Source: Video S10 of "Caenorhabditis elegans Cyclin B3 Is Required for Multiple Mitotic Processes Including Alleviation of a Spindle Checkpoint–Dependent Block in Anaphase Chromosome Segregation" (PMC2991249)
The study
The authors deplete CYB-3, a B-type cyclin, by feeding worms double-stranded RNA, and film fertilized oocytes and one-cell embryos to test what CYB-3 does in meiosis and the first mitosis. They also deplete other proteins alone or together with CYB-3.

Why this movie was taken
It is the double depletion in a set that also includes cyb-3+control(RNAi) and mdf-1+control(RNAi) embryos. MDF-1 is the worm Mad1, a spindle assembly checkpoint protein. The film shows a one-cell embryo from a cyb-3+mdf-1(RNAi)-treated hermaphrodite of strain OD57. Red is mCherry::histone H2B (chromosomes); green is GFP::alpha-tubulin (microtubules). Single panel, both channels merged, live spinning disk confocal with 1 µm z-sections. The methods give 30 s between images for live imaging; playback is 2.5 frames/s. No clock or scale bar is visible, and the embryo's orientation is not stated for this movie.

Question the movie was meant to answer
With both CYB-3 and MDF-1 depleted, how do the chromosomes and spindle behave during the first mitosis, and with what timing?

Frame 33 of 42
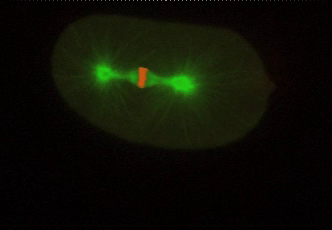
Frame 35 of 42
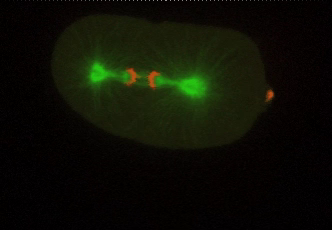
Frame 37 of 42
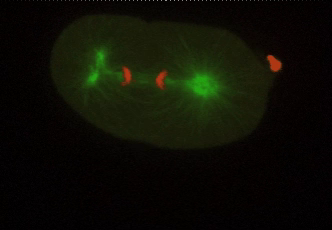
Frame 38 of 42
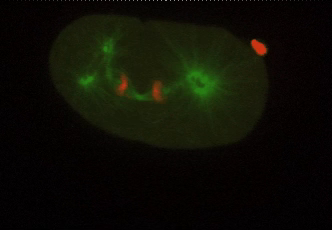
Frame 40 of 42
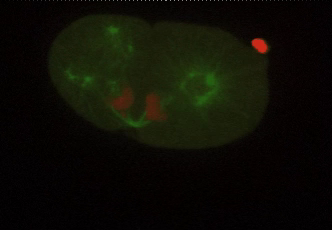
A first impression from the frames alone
Furrowing, centrosome breakup and decondensation follow very soon after the late sister separation. Seen: sisters first appear apart at frame 34 and a cortical notch is present by frame 35. The posterior centrosome flattens and splits by frames 36-37, and chromatin is blurring and spreading by frames 38-40. Several exit events therefore fall within about 0.5-3 min of separation at the nominal interval. Inference: the mitotic-exit programme may run on a clock started near envelope breakdown, while CYB-3 loss delays only chromosome separation and so compresses the interval between them. This fits the companion cyb-3+control film, where the notes report centrosome splitting and furrowing without separation. The notes did not treat this compressed order as a finding of its own.

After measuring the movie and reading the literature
Centrosome breakup, not decondensation, crowds late chromosome separation
In worm embryos lacking cyclin B3 and a checkpoint protein, chromosomes separate late and centrosomes break up sooner afterwards than usual (2 of 2 embryos measured), but chromosome unpacking keeps its normal delay (3 of 3), and the paper already plots this.

In the worm zygote, sister separation is followed by furrowing, chromatin decondensation and centrosome breakup. The first reader proposed that all three crowd together after the late separation in the cyb-3+mdf-1 embryo because mitotic exit runs on a clock from nuclear envelope breakdown.

What could not be tested comes first. No movie carries a CDK1, cyclin B1 or membrane marker, so the cause is open. Only one cyb-3+mdf-1 movie shows tubulin; the second embryo with tubulin is cyb-3+san-1.

The events are there. Chromatin is one body until frame 33 and two from frame 34. A furrow exceeds metaphase noise at frames 35-36. The posterior centrosome flattens and splits at frames 36-38, and chromatin falls below half at frame 39.

Controls divide the claim. Chromatin falls below half about 4-5 frames after separation in 3 of 3 double-depleted and 2 of 2 comparison embryos (one S11 value is contaminated). Decondensation is not compressed. Furrowing starts 1 frame after separation in control, 2-3 in mdf-1, and 1-2, 1 and -1 in the doubles: at most a hint at 30 s sampling. Tubulin falls below 60% at +4 and +5 frames in 2 of 2 doubles, against +7 in control and not by +9 in mdf-1. At the loosest cut-off, integrated tubulin below 70%, control and doubles are equal at +4, so the lead concerns full collapse.

The proposed anchor fails. Breakdown-to-furrow is about 7 and 9-10 frames in the comparison movies, 11-14 in doubles and about 20 in cyb-3+control. Figure 3D suggests metaphase instead: metaphase to centrosome breakdown is roughly 290-330 s in every condition, while intervals summed from envelope breakdown grow from about 447 to 535 and 650 s (my readings). My own movies do not confirm that constancy: 10, 11, 15 and over 12 frames.

The paper already holds the real part. Figure 3D shows anaphase unchanged and telophase halved, about 182 to 90 s, in 17 double-depleted embryos. The text reports furrowing and the centrosome cycle without segregation in cyb-3(RNAi) and discusses the uncoupling. Figures 4-6 add no exit interval for the double. Drosophila cells lacking cyclin B3 can also undergo cytokinesis without anaphase.

Best reading: separation and decondensation shift late together, and centrosome collapse follows sooner. What remains unreported is the furrow interval in the double, early in 1 of 2 cyb-3+mdf-1 embryos. This is largely an already plotted result.

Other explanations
1. Whole exit programme on an NEB clock (the reader's). For: furrow and centrosome breakup occur without separation in S8; the Discussion says breakdown keeps its time relative to NEB. Against: decondensation keeps its delay in 3 of 3 doubles, NEB-to-furrow is longer in 3 of 3 doubles than in both comparison movies (S29 only slightly longer than S9), and Figure 3D sums differ. About 7%.
2. Whole exit programme shifts with anaphase. For: decondensation, furrow within 1-2 frames, the 70% integrated tubulin cut-off, and S11's long congression-to-collapse interval. Against: stricter tubulin cut-offs and the halved telophase in Figure 3D. About 10%.
3. Focus, bleaching or display artefact. For: merged movies, few embryos, differing display scaling, polar body and neighbours contaminating some values. Against: visible structural splitting, normalised peaks, n=17 group data. About 3%.
4. A stretched spindle pulls centrosomes apart early. For: poles are further apart around NEB in cyb-3+mdf-1 (Figure 4D) and the posterior centrosome splits. Against: in Figure 4D the double's separation is near or below control by 240-300 s; PMC7147112 says raised pulling alone does not cause early fracture. Not tested; about 5% as sole cause.

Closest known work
Nearest: PMC2991249, the source (opened, passages and figures): same condition, same compression of centrosome breakdown plotted; left over is only the furrow interval in the double.
PMC7660922 (opened, passages): Drosophila cells without CycB3 sometimes undergo cytokinesis without anaphase, and it cites an earlier role of CycB3 in restraining furrowing. Same furrow-separation uncoupling; no centrosome timing, and its genetic embryo arrest is not checkpoint-dependent.
PMC3722485 (opened, passages): control worm centriole separation 125 s after anaphase onset and close to cytokinesis; no cyb-3 data seen.
PMC7147112 (opened, passages): worm centrosome scaffold weakens at anaphase onset and disassembles about 150 s later through pulling forces; no cyclin B3.
PMC3411242 (opened, passages): CYB-3 dosage and anaphase onset with and without MDF-1; no exit order in the passages.
PMC5829501, PMC6684319, PMC6706241: search abstracts only.

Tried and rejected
Convex-hull furrow depth: noisy, contaminated by neighbours in S8 and S11. First radial-edge version: failed in S9 and S11. The revised local-indentation measure recovers the visible control furrow; its S11 upper window is unusable and S8 is weak. Whole-embryo red peak: polar-body contamination, replaced by a spindle box; S5 gaps near 100 px and S11 f52 are still contaminated and ignored. Tubulin in S8 stays above 60% although breakup is visible, so this measure misses breakup there. GFP::DHC-1 values from S29 are not tubulin and were not used.

